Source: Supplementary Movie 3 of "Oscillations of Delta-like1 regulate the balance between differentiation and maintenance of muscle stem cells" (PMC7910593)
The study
The authors image luciferase-based reporters of Dll1 in mouse muscle stem cells, alone or touching other cells, and test what Dll1 does in self-renewal and differentiation.

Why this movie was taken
To follow Dll1 expression in a cell within a larger group. Wild-type muscle stem cells were co-transfected with EpDll1-NanoLuc (a luminescent Dll1 expression reporter) and nGFP (marks transfected cells), mixed 1:50 with untransfected cells, and left overnight on a non-adherent dish, where they clump into spheres in which cells constantly contact each other. Left panel: NanoLuc bioluminescence (grey; brighter means more reporter). Right panel: bright field with GFP in green. One image every 10 min; bioluminescence exposure 5 min, bright field 30 ms. The printed clock (h:min) runs from 00:00 to 16:20. There is no scale bar in the frames.

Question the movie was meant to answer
How does the Dll1 reporter signal behave over time in a wild-type muscle stem cell surrounded by other muscle stem cells?

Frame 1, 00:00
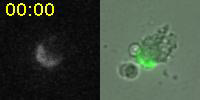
A muscle stem cell carrying the Dll1 reporter sits at the edge of a small cluster of wild-type neighbours, and its reporter is already on, at a modest level. nGFP marks transfected cells, and here it lies in a curved cap against the clump. The NanoLuc light forms a matching crescent, as expected if the cell is flattened around its neighbours, although two adjoining transfected cells cannot be excluded. The rest of the cluster and the rounded cells beside it are essentially dark, consistent with the 1:50 mixing; they may well express their own Dll1, but carry no reporter to show it.

Dll1 on one cell's surface activates Notch on the cell it touches, releasing the Notch intracellular domain, which switches on targets such as Hes1. In other work on activated muscle stem cells, Hes1 represses its own gene and oscillates with a period of a few hours, while MyoD promotes Dll1 and Hes1 represses it. Contact therefore couples neighbouring cells, so ligand output in one could depend on signalling from those around it.

The movie asks whether reporter output in this setting stays steady, drifts or pulses. A single frame gives only a starting level, and NanoLuc reports expression with some delay, probably set by reporter turnover.

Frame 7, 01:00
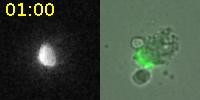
The reporter cell has switched from low to strongly rising Dll1 output. Its NanoLuc signal sagged slightly over the first half hour, then climbed steeply from about 00:40; by 01:00 total light is nearly three times its starting level, a lower limit because the brightest part is reaching the display ceiling. The light filled in from a thin crescent to an oval while nGFP kept much the same area and brightness. Because the summed light rises and nGFP does not surge, concentration of a fixed amount of reporter cannot explain the change. NanoLuc needs no ATP (PMC11878008), which makes a change in cellular energy a poor explanation, though substrate access could contribute.

Probably Dll1 promoter activity recovered before the light did, perhaps as Hes1 repression eased while MyoD, which induces Dll1 in myoblasts (PMC8376015), kept driving it. This movie shows neither factor.

A large rounded neighbour came up against the reporter cell by 00:20, before the rise. That may be coincidence: Notch activation in the reporter cell would be expected to raise Hes1 and lower Dll1, and 20 minutes is short for a new transcriptional response. One rise is not yet a pulse; a fall must follow.

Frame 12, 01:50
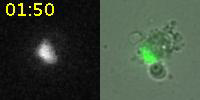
The reporter cell has passed through a Dll1 peak and is now shutting output down, so the earlier rise was the front of a pulse. NanoLuc light was brightest from about 01:10 to 01:30, where the display saturates and hides the exact maximum, then fell clearly by 01:40 and further by 01:50. The cell stays compact and its nGFP stays bright as the light drops, which argues against cell loss or leakage and further weakens shape as the driver of the rise.

So quick a fall requires both reduced synthesis and rapid loss of reporter mRNA and protein; a stable luciferase would have lingered. The promoter was therefore probably already slowing while light was near its peak. Returning Hes1 repression, perhaps reinforced by Notch input from neighbours, is a plausible brake, though neither is seen here. The large rounded neighbour remained against the cell through both peak and decline, so contact alone does not set the level. One pulse does not establish a rhythm.

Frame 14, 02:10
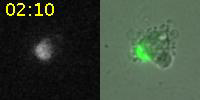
The reporter cell is still shutting down Dll1 output: its NanoLuc light falls again at 02:00 and 02:10, to roughly half to two-thirds of its 01:50 brightness on this uncalibrated display. There is no plateau yet, so reporter loss continues to outpace new synthesis. This is what a repressed or nearly silent promoter would give with short-lived mRNA and protein, and Hes1 remains the likely but unseen repressor. The dimming light does not spread over a wider area and nGFP stays bright, so flattening of the cell or leakage of its contents explains little of the fall.

The large rounded neighbour meanwhile shifts along the cluster and spreads against the untransfected cells, probably through adhesion, leaving less apparent contact with the reporter cell. Because the decline began while the two were still closely apposed, this move cannot have started it. It does show that the cell's signalling partners are changing, even though contact with the rest of the cluster persists.

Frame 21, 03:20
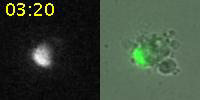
The reporter cell has switched Dll1 output back on, making this a second pulse. NanoLuc light sank to a trough near 02:40, low but not zero, then climbed from 03:00 to about three times the trough by 03:20, with only its core near the display ceiling. The troughs near 00:30 and 02:40 lie roughly two hours apart, close to the few-hour Hes1 rhythm known in these cells, although two rises cannot establish regularity. Recovery while nGFP stays bright shows the cell was not dying or losing its reporter plasmid. Probably Hes1 protein decayed during the low phase and released the promoter to MyoD again; neither is visible.

The large neighbour rounded up and moved outward along the cluster, away from the reporter cell, so its close apposition is not needed for a rise. Contact with other cells persists.

A faint patch deeper in the cluster, clearest around 02:40, does not brighten with the main cell. It may be a weakly expressing second transfected cell, so my "essentially dark" cluster needs qualifying.

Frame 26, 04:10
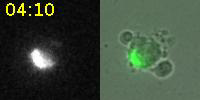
The reporter cell has carried its second Dll1 pulse to a maximum and may be starting to turn output down. Its NanoLuc light saturated the display by 03:40, was greatest near 03:50, and at 04:10 the saturated area shrank as the cluster-facing side dimmed. Because the cell is also bending back into a crescent, seen with nGFP too, that last change could be partly shape; a clear fall is still needed. The maxima, near 01:20 and 03:50, lie about two and a half hours apart, roughly matching the trough spacing and supporting an oscillator, perhaps Hes1 feedback.

The cluster meanwhile takes on a rounder, smoother outline. Cadherin adhesion and cortical tension could draw the cells together and press the reporter cell flat along the rim, but the change appears within 10 to 20 minutes and a shift of focus could contribute. The small rounded cell on the flank opposite the large neighbour, present since the start, comes back into sharp focus beside the reporter cell, and the large neighbour remains attached. High Dll1 output thus coexists with sustained contact. The faint patch deeper in stays weak.

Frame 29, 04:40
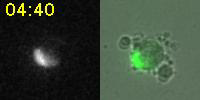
The reporter cell is now clearly ending its second Dll1 pulse, which settles the doubt left at 04:10. NanoLuc light falls at each time point, from broad display saturation to a grey crescent with only a small bright core by 04:40. The crescent keeps much the same outline and nGFP stays bright, so shape change or loss of the cell explains little of this fall. As in the first pulse, reporter loss must be outpacing new synthesis. Returning Hes1 repression is the likely but unseen cause.

The two declines became clear about two and a half hours apart (01:40 and 04:10–04:20), matching the spacing of the maxima. Two cycles suggest a rhythm but cannot prove it.

The reporter cell stays pressed along the cluster throughout, so Dll1 again switches down without visible loss of contact. The large neighbour, meanwhile, has a narrower junction with the cluster and a more irregular outline, perhaps from cortical remodelling. The faint deeper patch fades towards background, too weak to show whether it cycles.

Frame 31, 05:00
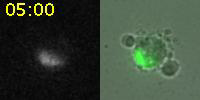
The reporter cell is still running down its second Dll1 pulse: its NanoLuc light falls again at 04:50 and 05:00, losing the bright core and leaving a dim, fairly even patch well above background. nGFP stays bright, so the cell is still there and reporter loss is again outpacing synthesis, with Hes1 repression the probable but unseen cause. If the spacing of the first two pulses holds, the trough should come around 05:10; no floor is visible yet.

The fade is uneven. The main body dims most, while the part along the cluster rim holds or slightly gains light, so the two are now similar. nGFP also extends along that rim, so the cell may be spreading or turning with the cluster, but a second transfected cell in a different phase, a possibility raised at the start, would look the same.

The large neighbour is smooth and round again, so its earlier irregular outline was transient. It remains attached, and Dll1 is falling without visible loss of contact.

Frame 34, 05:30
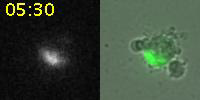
The reporter cell has reached the floor of its second Dll1 cycle and is switching output on again, the start of a probable third pulse. Its NanoLuc light was weakest at 05:10, when the predicted trough was due, then strengthened at 05:20 and 05:30. The troughs, near 00:30, 02:40 and 05:10, are now spaced by just over two and about two and a half hours, which strengthens the case for an oscillator, though the new maximum is still to come. nGFP shows no matching surge, so the rise is unlikely to be just compaction. Falling Hes1 probably released the promoter again, unseen here.

The recovery began across both the main body and the rim extension, then concentrated in the body near where they meet. The early joint rise slightly favours one cell, but does not exclude two.

The small rounded cell on the opposite flank settles closer against the cluster, beside the reporter cell, and the large neighbour stays attached. Dll1 therefore rises without visible loss of contact.

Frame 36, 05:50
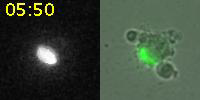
The reporter cell is driving a third Dll1 pulse: its NanoLuc light climbs at 05:40, first at the end facing the large neighbour, then saturates the display across the whole cell body by 05:50. Going from trough to saturation took about 40 minutes, similar to the earlier rises (roughly 40 and 60), as expected if the promoter is repeatedly released from repression, probably by Hes1 decay. On the earlier spacing, the maximum is due around 06:20.

The cell also draws in its rim extension, and nGFP and NanoLuc now form one compact oval. Compaction may add some brightness, but the saturated area covers most of the cell, so the rise is more than light gathered into a smaller spot. One cell now looks likelier than two, though rotation of the cluster could hide a second.

The large neighbour swings back against the reporter cell's end while the small rounded cell shifts outward, so its inward settling was brief. The rise began before this rearrangement, so the rearrangement did not start it.

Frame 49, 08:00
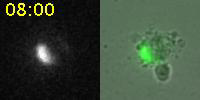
The reporter cell ends its third Dll1 pulse, then fires a fourth without first shutting down. NanoLuc light is greatest around 06:00, slightly ahead of the expected maximum, and recedes only to about 60% of that level by 06:50, more than twice the earlier trough levels. It then climbs again to a maximum near 07:30 almost as bright as the third, and is clearly falling at 08:00. This cycle is shallower and quicker, with maxima about an hour and a half apart rather than more than two, so the rhythm is less regular than the first cycles suggested.

Repression, probably by Hes1, may have been weaker or briefer, letting the promoter restart before the reporter cleared; changing Notch input or transcriptional noise could do this. The second rise comes with a renewed tail along the cluster rim, so a second, out-of-phase cell remains possible, although the main body brightens too. nGFP stays strong at 08:00, arguing against cell loss.

The large neighbour shifts but stays attached, while the cluster edge becomes more granular, perhaps from blebbing or a focus change.

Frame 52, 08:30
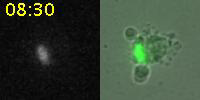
The reporter cell is now shutting Dll1 output down properly, ending the pulse that peaked near 07:30. Its NanoLuc light drops at every time point, from near-saturating at 08:00 to a dim, fairly even grey oval by 08:30, with total light down to about a third. The oval fades as a whole without spreading and nGFP stays strong, so flattening or cell loss explains little of it. As before, reporter loss is outpacing synthesis, probably under restored Hes1 repression, which is unseen here. The light remains well above background, with no floor yet.

The tail along the cluster rim has gone and the body dims as one unit, which favours a single cell, though rotation could still hide a second.

The large neighbour rolls round the cluster to press against the reporter cell's end by 08:20–08:30. The fall was already under way, so this contact did not start it, although added Notch input could prolong it. The small rounded cell at the opposite end comes in and out of focus, so its contact is uncertain.

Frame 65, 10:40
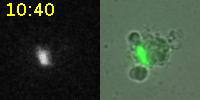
The reporter cell completes its Dll1 shutdown and begins a slow recovery. Its NanoLuc light bottoms out near 09:10, the lowest floor so far but still above background, then builds gradually, mostly after 09:40. By 10:40 the core is fairly bright, yet total light is only about a third of the earlier maxima, because the lit area is small. nGFP changes little in brightness or extent, so compaction or a change in cell health explains little of the recovery.

Earlier rises took roughly 40 to 60 minutes from floor to saturation; this one is still incomplete after 90. The promoter is probably being released more gradually, perhaps through slower Hes1 clearance or weaker MyoD drive; neither is seen. The trough itself was not late: it follows the shallow one near 06:50 by about two hours and twenty minutes, close to the earlier spacing, so it is the rise that has changed.

The large neighbour stays at the reporter cell's end through trough and rise, with a double outline by 10:40, perhaps a bleb or an overlapping cell. Its nearby presence may slow Dll1 recovery but does not prevent it.

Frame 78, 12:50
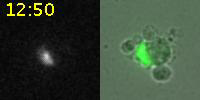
The reporter cell carries its slow Dll1 recovery to a full maximum and is now shutting it down. NanoLuc light brightens to a plateau from 11:00 to 11:20, then nearly doubles within half an hour, saturates most of the cell at 11:40–12:10, and falls at 12:30 to a dim oval by 12:50. nGFP stays bright and its patch even widens while the NanoLuc area shrinks, so flattening or cell loss explains little of the fall. Restored Hes1 repression is again the likely, unseen brake.

The climb from the 09:10 trough took nearly three hours in two steps, a slow rise to the plateau and then one as fast as the early pulses. This cycle already exceeds three and a half hours, so the cell pulses repeatedly but not at a fixed two-hour period. Slower Hes1 turnover or changing Notch input could stretch it; a second burst launched from a partly active promoter would also give two steps.

The large neighbour moves along the cluster, off the reporter cell's end, before the maximum. Its leaving might have eased Notch input, but Dll1 falls without its return and with cluster contact intact.

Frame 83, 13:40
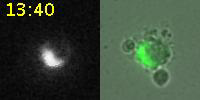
The reporter cell reaches the floor of its cycle and fires another Dll1 pulse. Its NanoLuc light is weakest around 13:00–13:10, strengthens at 13:20 and is near-saturating across most of the body by 13:40, with total light more than tripled. This climb takes 30–40 minutes, as fast as the early ones, so the preceding slow rise was not a lasting slowdown. Rapid release from Hes1 repression is the likely, unseen cause.

The cell brightens while extending along the cluster rim, with nGFP following and showing no matching surge, so compaction cannot explain this rise. Body and extension brighten together, again favouring one cell.

From the 09:10 trough to this one took nearly four hours, the longest cycle so far. The 11:00–11:20 plateau falls near its middle and could mark a beat that failed to repress the promoter fully, but light barely dipped there, so counting it as a trough is a guess.

The large neighbour rounds up onto a narrower junction just before the rise, possibly coincidentally. Small dark bodies replace a pale cell on the cluster's edge, perhaps blebbing or death.

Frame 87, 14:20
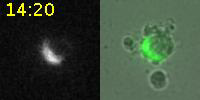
The reporter cell has passed the maximum of this short Dll1 pulse and is shutting output down again. Its NanoLuc light saturates the display around 13:40–13:50, retreats to a narrower core by 14:00–14:10, and is a grey crescent at 14:20. The cell flattens along the cluster as the cluster rounds up, which could thin the light somewhat, but nGFP stays bright, so reporter loss outpacing synthesis is the better reading, probably under returning Hes1 repression. This maximum follows the last by about two hours, which supports a rhythm near two hours, with some cycles less complete.

The large neighbour, on a narrowing junction since before this pulse, separates from the cluster by 14:20, and the small rounded cell also comes away from the reporter cell by about 14:10. Losing Notch input should, if anything, ease repression and raise Dll1, and the fall was already under way when the large neighbour left, so that departure did not start it. The next cycle will show whether pulsing persists without this neighbour, though cluster contact remains.

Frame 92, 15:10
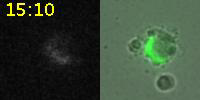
The reporter cell has run its Dll1 output down close to the floor of another cycle. Its NanoLuc light falls quickly to about half by 14:40, then more slowly to a faint smear by 15:10, while nGFP stays bright along the same crescent, so the cell has not been lost. This decelerating fall is what a largely silent promoter would give as short-lived reporter mRNA and protein decay. The halving time of roughly 20 minutes on this uncalibrated display shows why the reporter can follow such fast pulses. Hes1 remains the probable, unseen repressor. A trough is due about now, two hours after the one near 13:00–13:10, but no recovery is visible yet; the cluster's shift at 15:10 may have blurred the last exposure.

The large neighbour's separation at 14:20 was not final: it comes back against the cluster around 14:30–14:40, then moves clear from 14:50. Dll1 falls throughout, so this brief contact does not set the decline, and the reporter cell still lies flat against the other cells.

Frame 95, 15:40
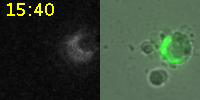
The reporter cell has reached the floor of its cycle and is switching Dll1 output back on. Its NanoLuc light stays faint at 15:10–15:20, then strengthens at 15:30 and 15:40 along the whole crescent, still well short of saturation. The cluster is drifting, which smears the long exposures, but the light gains both area and brightness while nGFP shows no matching surge, so total output has probably risen. Release from Hes1 repression remains the likely, unseen cause.

The trough falls about two hours after the one near 13:00–13:10, when it was due, which strengthens the case for a rhythm near two hours. The upturn begins with the large neighbour off the cluster since about 14:50, though it passes close at 15:30, so sustained contact with that cell is not needed to restart Dll1. Its departure could instead have eased Notch input, but the on-time trough makes that unnecessary. The reporter cell stays wrapped around the other cells, so this does not test pulsing without contact.

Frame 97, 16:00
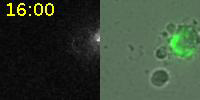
The reporter cell does not visibly carry its new Dll1 upturn into a full pulse: its NanoLuc crescent dims at 15:50 and is barely above background at 16:00, while nGFP stays bright along the same crescent, so the cell has not been lost. The 15:30–15:40 rise, which roughly doubled total light, was therefore brief and reached only about half of the previous maximum. Hes1 repression may have returned early, cutting the pulse short, but the cluster is drifting and losing focus, which would thin light collected over a long exposure and makes this fall less certain than earlier ones. It weakens rather than breaks the case for a two-hour rhythm.

A separate, brighter NanoLuc source appears at the far side of the cluster, faint at 15:50 and strong at 16:00, where the edge of another body comes into view. It lies away from the nGFP crescent, so it may be a second reporter-carrying cell the cluster is drifting toward, in a different Dll1 state. Its Dll1 could add Notch input to the cluster, but contact with the reporter cell is not visible. The large neighbour stays detached.

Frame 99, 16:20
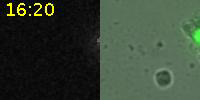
The cluster drifts out of the field with the reporter cell still wrapped on it, so the readable Dll1 record ends soon after the crescent dimmed. At 16:20 only a sliver of the cell is in view, with bright nGFP and almost no NanoLuc light. That fits a low phase but is too little to measure, so the 15:30–15:40 upturn remains unconfirmed as a pulse. The brighter source persists at the field's edge at 16:10 and nearly vanishes by 16:20. It holds its place there while the cluster moves, which suggests it is not part of the reporter cell, but it is cut off and cannot be matched to any nGFP cell, so a second reporter cell remains only a possibility. The large neighbour stays behind, rounded, intact and dark.

Over 16 hours, this muscle stem cell in contact with others fired six clear Dll1 pulses instead of holding a steady level. Most troughs lie about two to two and a half hours apart, if the shallow one near 06:50 is counted, but the interval from 09:10 to 13:05 was nearly four hours. Hes1 feedback is the likely pacemaker, but neither Hes1 nor Notch activity was imaged, and one cell cannot show whether contact is required.

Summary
A wild-type muscle stem cell carrying EpDll1-NanoLuc stayed pressed against other cells and raised and lowered Dll1 reporter output repeatedly. Six clear pulses peaked near 01:20, 03:50, 06:00, 07:30, 12:00 and 13:45. Deep troughs came near 00:30, 02:45, 05:10, 09:10, 13:05 and 15:00, with a shallow one near 06:50, when light fell only to about 60% of the preceding maximum. An upturn at 15:30–15:40 roughly doubled the light but failed to develop visibly before the cluster drifted away. nGFP persisted through the falls, arguing against cell loss.

The rapid changes imply changing promoter activity read through short-lived reporter mRNA and protein. In other work, MyoD directly induces Dll1, which activates Notch in neighbouring myoblasts (PMC8376015); Hes1, a Notch target, represses itself and Dll1. This circuit probably paces the pulses, but its factors were not imaged.

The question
In this cell, Dll1 reporter output oscillates while other cells touch it; it neither stays steady nor drifts. The movie shows the pulsing clearly but answers only partly how regular it is. The first cycles are the best evidence: troughs at 00:30, 02:45 and 05:10 alternate with maxima at 01:20, 03:50 and 06:00. The next two trough intervals were about 1 h 40 min and 2 h 20 min, one lasted nearly four hours, and the last about two. The strongest rhythm is thus a little over two hours, but it is noisy from cycle to cycle. Display saturation hides true amplitudes and drift weakens the ending. A companion recording of an isolated cell on a muscle fibre, with a different Dll1 reporter, also rises and falls, with maxima about five to six hours apart. Contact is therefore probably not needed for Dll1 to fluctuate, though it may make the rhythm faster or more regular. Two single cells cannot settle that, or whether neighbours synchronise.

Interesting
Uneven cycles. One cycle began from a shallow trough near 06:50 and another, from 09:10 to 13:05, took twice as long as most, with a plateau at 11:00–11:20 near its middle. Both may reflect incomplete repression at an otherwise regular beat. Confidence is moderate for the first, which dips and recovers clearly, and low for the plateau, where light barely falls. Unsaturated traces from many cells, with Hes1 imaged alongside, would test it.

Changing neighbours. Pulses rose and fell as the large neighbour approached, moved and finally left, so persistent contact with that cell seems unnecessary. I am fairly confident of this, but not that pulsing is independent of Notch, since other contacts remained. Comparing many isolated cells, Notch inhibition and Dll1-deficient neighbours would separate these.

Cluster remodelling. The cluster looked granular at 00:00, compact at 04:10, granular at 08:00 and compact again at 13:40. Adhesion or cortical tension may vary, changing the area for Notch signalling. Confidence is low, because rotation and focus could mimic this, and Dll1 was high in both states. Three-dimensional membrane imaging with cadherin or myosin perturbation would test it.

